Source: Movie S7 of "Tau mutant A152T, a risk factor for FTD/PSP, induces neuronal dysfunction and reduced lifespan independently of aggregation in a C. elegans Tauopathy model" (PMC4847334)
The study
The authors make worms expressing human Tau (2N4R), either wild-type or with the A152T mutation, in all neurons at lower or higher levels, and examine how the neurons and their transport are affected.

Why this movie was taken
It is one of four comparable movies (non-transgenic, wild-type Tau low, wild-type Tau high, A152T Tau low) used to follow mitochondria over time. This worm is from the line with higher wild-type Tau (Tau wt-hi). A GFP fused to a mitochondrial localization signal labels mitochondria in the touch (mechanosensory) neurons; they appear bright in a greyscale epifluorescence image. Adult worm, anaesthetised with 2-3 mM levamisole, 63x. Single panel; the cell body is out of view to the left, so anterograde is rightward. In this movie set, white arrows mark anterograde and pink arrows retrograde mitochondria. Recorded at 3 frames per second for 2.5 min, shown at 10x speed. Scale bar 5 µm. Not stated: whether the worm is a day-1 or day-3 adult, and whether the region is proximal or mid axon.

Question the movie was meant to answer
Do mitochondria move in this neuron, and if so in which direction, how far and how continuously?

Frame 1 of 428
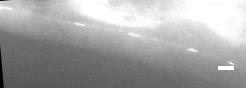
A touch receptor neuron sends one long, thin axon along the body wall, and this stretch of about 75 µm must be supplied with mitochondria from a cell body out of view. Mitochondria provide ATP and buffer calcium locally. In axons generally, kinesin-1 carries them outward along microtubules, which have their plus ends pointing away from the soma, and dynein brings them back; most sit docked at any given time. Tau binds the same microtubules, and in other systems it inhibits kinesin-1 while affecting dynein less (PMC5902456). This worm carries the higher level of wild-type human Tau, so the test is whether mitochondria still travel, which way, and with how many pauses.

At the start, five bright mitochondria labelled by the targeted GFP lie in single file, tracing an axon whose shaft is barely visible. Most are rods 3-4 µm long aligned with the axon, the most distal only about 2 µm, with centres roughly 12 to 23 µm apart. Much fainter spots, probably small mitochondria, lie on both sides of the middle rod. The diffuse glow alongside is probably gut autofluorescence. Sparse spacing alone does not show a transport defect, since normal adult touch neurons hold only about 5 mitochondria per 100 µm (PMC5997755), and one frame cannot separate docked from moving organelles.

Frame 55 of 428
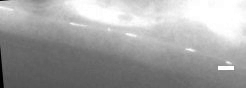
Axonal transport is working here at low level, and the movement seen so far is mostly toward the soma. At about 5-6 s a small, dim mitochondrion separates from the soma side of the middle rod, then creeps away, opening the gap from roughly 3.7 to 5 µm over 12 s with a near-standstill on the way. That averages little more than 0.1 µm/s, well below typical motor-driven runs, so probably dynein pulls in short bouts broken by pauses. On the other side of the middle rod, another dim mitochondrion that has sat about 5 µm beyond it moves nearly 3 µm toward the soma in about 3 s, then is lost from view. At close to 1 µm/s this also fits dynein; whether it joined the middle rod or only faded cannot be told.

The next rod toward the soma lengthens from about 3.5 to 5.5 µm, mainly by a thin distal extension. A second mitochondrion arriving or sliding out from alongside, or stretching by a motor, could each explain it.

The three rods farther out shift together by under 1 µm, which is movement of the worm; they remain docked. Whether Tau causes the pausing needs the control.

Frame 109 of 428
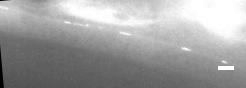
The retrograde mitochondrion now makes a fast run that fits a motor pulling it. After hardly moving for about 3 s, it jumps roughly 3 µm toward the soma within about a second, creeps another 1 µm or so over 7 s, and halts at the distal end of the long proximal rod. Dynein is the likely motor, so the earlier crawl probably reflects pauses or weak engagement with the microtubules rather than motors unable to pull at speed. Two fainter spots show behind it at the same moment and fade later, so its identity through the jump rests on matching brightness.

The long rod resolves into a bright proximal part and a thin distal part with a narrow gap between them. The thin part reaches outward by less than about 0.5 µm; the space beside it closes mainly because the retrograde mitochondrion moves in. Two mitochondria lying end to end, or fission of one, would look the same. Contact here does not establish fusion.

The three outer rods shift nearly together with the worm and remain docked. Retrograde transport therefore persists with high Tau, so far in short excursions. Whether the stop reflects Tau or the neighbouring mitochondrion is open.

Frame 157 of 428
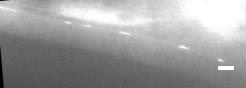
Despite the high Tau level, this axon supports a longer retrograde run than any seen earlier, marked by the pink arrow. A faint, thin mitochondrion emerges on the soma side of the bright proximal rod and travels about 12-13 µm in 9 s to the most proximal rod, whose visible length then grows distally by about 2 µm. It starts slowly, at roughly 0.5 µm/s for the first 4 s, then covers most of the distance at 2 µm/s or a little more. Dynein is probably working nearly continuously by then, so at least some tracks are open over this distance. Where it came from is unclear; it may have slipped past the bright rod or separated from it. Overlap at arrival cannot be told from fusion.

The earlier retrograde mitochondrion stays stalled. The thin mitochondrion beside it draws away from the bright rod, opening the gap to about 3 µm, consistent with weak kinesin pulling or with shortening of the organelle. The outer rods remain docked, shifting only slightly with the worm. My earlier description of only short excursions no longer holds.

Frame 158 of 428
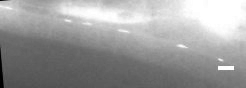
The axon as a whole moves here, not its mitochondria along their tracks. In a single frame interval, about 0.3 s, the mitochondria in the middle of this stretch shift sideways together by roughly 0.6-0.8 µm, the outer ones less and the most distal hardly at all. Motors move cargo along microtubules and cannot carry a row of separate mitochondria across the axon in step, so the body wall is probably flexing slightly, as residual muscle activity under light levamisole would do. The docked mitochondria ride along with the axon and keep their order, and the small changes in spacing are too slight to call transport.

The most proximal rod is the possible exception: its visible distal end retreats toward the soma by about 1 µm, more than its neighbour moves. The mitochondrion that has just arrived may be continuing its dynein-driven run, but body movement or a change in focus could also account for this. The interval says nothing new about Tau.

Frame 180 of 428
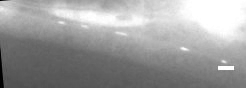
Over these roughly 7 s no mitochondrion makes a clear motor-driven run; what moves is mainly the worm, whose body wall and axon stretch slightly. Proximal mitochondria drift toward the soma, by about 2 µm for the bright rod, while the two most distal shift outward by about 1 µm, and the gut edge slides the same way as the proximal ones. Motors acting on separate cargoes would be unlikely to give this graded pattern, whereas relaxing or flexing muscle would. The most proximal rod retreats by little more than 1 µm, in step with the bright rod, so the retreat I suggested might be continuing dynein transport is better explained by body movement. At the very end it gives way abruptly to a diffuse glow in the same place as its neighbours blur, so it has probably left focus rather than moved away.

The gap from the bright rod to its thin distal neighbour widens by another 1-2 µm, more than the average stretch predicts. Uneven stretching, a small slide along the microtubules, or apparent shortening of the thin mitochondrion as focus drifts could each contribute. The others look docked, which alone cannot be blamed on Tau.

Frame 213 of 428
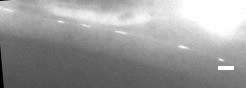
After about 6 s of quiet, the most proximal mitochondrion begins to move away from the soma. At first only a diffuse glow marks it; then its distal end creeps out and sharpens, and by the end lies about 2 µm farther out, relative to the steady bright rod, than when it was last sharp. Returning focus explains the sharpness but not this change of position, so outward transport, probably by kinesin-1, is the likelier reading.

The two most distal mitochondria shift toward the soma by about 0.4-0.6 and 0.9 µm, while the middle and bright proximal rods barely move. This reverses part of the earlier outward drift and keeps their order, so the body wall is probably recoiling with its docked cargo.

The thin mitochondrion beyond the bright rod now appears about 0.5 µm longer distally, with a faint tail. The stalled retrograde mitochondrion lying end to end with it, resolved by sharper focus, could explain this without stretching or fusion. The pause before this advance also occurs in healthy axons, so it does not implicate Tau.

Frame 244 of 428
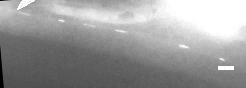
Outward transport now shows plainly despite the high Tau level, and kinesin-1 is the likely motor. The most proximal mitochondrion travels about 5 µm away from the soma in 10 s while its neighbours hold still, so the body wall cannot be carrying it. It first creeps, then advances at roughly 0.7 µm/s, nearly stops, and finally moves again at about 1 µm/s. The white arrow marks the same anterograde run. Stop-and-go progress probably reflects motors repeatedly losing and regaining traction; Tau could contribute, but such pauses also occur in normal axons.

The thin mitochondrion beyond the bright rod resolves into two faint segments end to end, the distal one reaching about 1.5 µm farther out. The previously stalled retrograde mitochondrion has probably been nudged outward, though stretching or fission would look similar. The brighter rods remain docked.

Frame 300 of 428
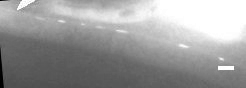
Outward transport continues at two sites, each in a brief bout, in the direction expected of kinesin-1. The most proximal mitochondrion advances about 4 µm over the first 9 s, at roughly 0.7 µm/s and then 0.3 µm/s. It then nearly stalls for the remaining 9 s, still about 4 µm short of the bright proximal rod. With no neighbour touching it, the stall suggests loss of motor drive, local anchoring or a track obstacle. Tau is one candidate, but these frames cannot single it out.

The faint end-to-end pair holds still for about 16 s, then separates within 3 s. The distal, longer segment moves 2-3 µm outward at nearly 1 µm/s, leaving a small spot behind. This weakens the stretching explanation and favours two independent mitochondria, though fission is not excluded. If the mover is the former retrograde traveller, as I suggested, it has reversed direction, but the small spot left behind makes that identity uncertain.

The four brighter rods remain docked.

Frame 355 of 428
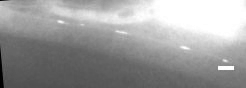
Both travellers move farther outward, probably on kinesin, until each reaches a docked mitochondrion. The most proximal one, nearly stalled for another 2 s, resumes at about 1 µm/s and comes up against the bright proximal rod by 6-8 s, so its earlier stall was a reversible pause, not lasting anchorage or a permanent block. Its faint trailing end lingers on the soma side of the rod for another 8 s or so, then fades, while in the last 2 s a faint tail projects distally. It may be slipping past the rod, but focus or changing overlap could look similar.

The farther traveller advances another 5 µm or so at roughly 0.5-0.8 µm/s and merges into the middle rod's outline within 7-8 s. It does not emerge clearly beyond it, and the rod ends little longer but about a third brighter, so overlap is likely; fusion cannot be excluded.

The small spot left behind holds still, and the outer mitochondria shift outward slightly, probably with the body wall. Docked mitochondria may be where travellers pause, independently of Tau: in normal touch neurons under levamisole, moving mitochondria can cross, pause or split at stationary ones (PMC8260276).

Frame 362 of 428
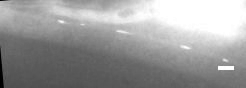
The axon is mostly quiet over these 2 s or so, but the traveller that merged with the middle rod may be starting to leave on its distal side. That rod holds its length for most of the interval while creeping outward by a few tenths of a micrometre. Only at the very end does a thin, tapered tip project about 1 µm farther from the soma. Kinesin pulling the second mitochondrion past a docked one would explain this, and would favour the overlap I suggested over fusion. Stretching of a single organelle or a focus change remains possible, since the tip has only just appeared.

The bright proximal rod keeps its faint distal tail without visible advance, so the other traveller, if that is what the tail is, is still paused there. The small spot and the two outer mitochondria stay docked, with only slight sideways drift of the body wall. So brief a pause says nothing about Tau.

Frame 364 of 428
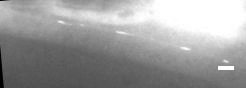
The body wall makes a small sideways jerk here, carrying the axon and its mitochondria together, so this is not transport. Almost nothing changes for the first third of a second. Then all five visible mitochondria shift across the axon by roughly 0.2-0.4 µm, more in the two outer ones, and keep their order. A slight muscle twitch under light levamisole is the likely cause, as in the earlier sideways jump.

Within the same step, the faint distal tails of the bright proximal rod and the middle rod each reach about 0.5 µm farther from the soma, while the bodies of both rods stay put along the axon. Kinesin may be easing both travellers past their docked partners. However, the outer rod looks sharper and the small spot dimmer at the same moment, so a change in focus could reveal more of each tail. Less than a second cannot separate these, nor does it bear on Tau.

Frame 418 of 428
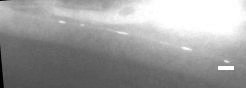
Outward transport, probably by kinesin-1, now carries both travellers past the docked mitochondria they had met, settling that the faint distal tails were moving organelles rather than a focus effect. Over 18 s each moves roughly 12 µm outward, while the docked rods stay put.

The proximal traveller leaves the bright rod, creeps past the stationary small spot over several seconds, then speeds up to about 1.2-1.7 µm/s and reaches the soma side of the middle rod. The farther one slides off the middle rod, nearly halts for about 6 s, then runs at a similar speed to within about 3-4 µm of the next docked rod.

The rods they leave remain as compact mitochondria, and the middle rod returns to about the brightness it had before its visitor arrived, so slipping past one another is more likely than lasting fusion, although brief fusion followed by fission is possible. Travellers pause at docked mitochondria but are not blocked by them, and the high Tau level has not closed these tracks. Whether Tau adds to the pausing still needs the control.

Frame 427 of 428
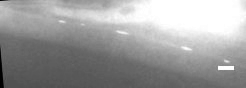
Both travellers keep moving outward as the recording ends, probably on kinesin, which brings each up to the next docked mitochondrion. Over 3 s, the proximal one creeps along the soma side of the middle rod, its trailing end advancing only about 1 µm in the first 2 s or so. It then draws in another 1.5-2 µm within 0.7 s, leaving a compact rod no longer distally than before. Overlap is the likeliest reading, given how travellers earlier slipped past docked neighbours, though sharper focus may exaggerate this last step.

The farther traveller also barely moves at first, then shows as a very faint streak within about 1-2 µm of the next rod. The docked rods and small spot hold position, so the body wall is not carrying them.

In this axon, high wild-type Tau permits mitochondrial transport in both directions, with pauses; most bright rods stay docked. Whether Tau reduces movement or lengthens pauses requires comparison across many axons with the non-transgenic control.

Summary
A touch neuron axon relies on mitochondria for local ATP and calcium buffering. Here a few bright mitochondria stay docked along the axon while small, faint ones travel between them, probably on kinesin outward and dynein inward; the motors themselves are not labelled.

Early movement was mainly toward the soma. One dim mitochondrion left the middle rod at about 6 s, crept, ran about 3 µm within roughly a second near 22 s, and came to rest at the bright proximal rod by about 29 s. Another dim one beyond the middle rod moved nearly 3 µm at 10-13 s and was lost. A third covered 12-13 µm in about 9 s, ending near 52 s. A quiet phase followed until about 66 s, with mostly body-wall motion.

Outward traffic then dominated. From about 66 s the most proximal mitochondrion advanced in bouts and met the bright rod at about 107 s. A second left a faint end-to-end pair near 98 s and merged with the middle rod's outline by about 108 s. Both emerged distally and ran about 12 µm farther by 139 s. At 142 s they lay at or close to the next docked mitochondria, while the docked rods remained in place.

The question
Yes, mitochondria move in both directions, and the movie shows this clearly for this axon. The longest retrograde run (frames 129-157) was 12-13 µm, slow for 4 s and then about 2 µm/s. Two anterograde travellers (frames 198-427) covered roughly 25 and 33 µm if their identities held through overlap, running at about 0.5-1.7 µm/s with repeated stops. The white arrow at frame 244 marks one of them. Most bright rods made no transport run. The movie answers only partly how far individual organelles go, because they overlap and reach the end of the recording. It cannot show whether high Tau alters transport. The one non-transgenic movie also has docked rods, a stop-and-go traveller that passes one of them, and a reversal, so none of these is specific to Tau; rates and pause lengths need many axons.

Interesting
1. Travellers pause where they meet docked mitochondria, then emerge beyond them (frames 300-427). The middle rod brightens by about a third while its visitor is there and returns to about its earlier level, which favours passing over lasting fusion. Bleaching experiments in normal touch neurons found that movers may cross, pause, or leave some matrix GFP in a stationary mitochondrion (PMC8260276). Repeating such bleaching in Tau worms, and in fusion mutants, would show whether Tau changes this exchange.

2. The moving mitochondria are faint and small, while most bright ones stay docked. Size or anchoring may set mobility. I am moderately sure, from few organelles; faintness could also reflect focus or motion, though small, faint movers are also described in normal touch neurons (PMC8260276). Measuring length against motility in many axons, and in fission mutants, would test this.

3. Traffic changed from mainly retrograde to mainly anterograde after about 66 s, and one organelle near the bright rod may have reversed. This could reflect a shift in motor balance. In touch neurons UNC-16/JIP3 and UNC-76/FEZ1 set the balance of transport in the two directions, while miro mutants leave mitochondrial density unchanged (PMC5997755). Chance is quite possible and my confidence is low. Longer recordings with single-organelle photolabelling, comparing non-transgenic and Tau worms and unc-16 mutants, would test it.

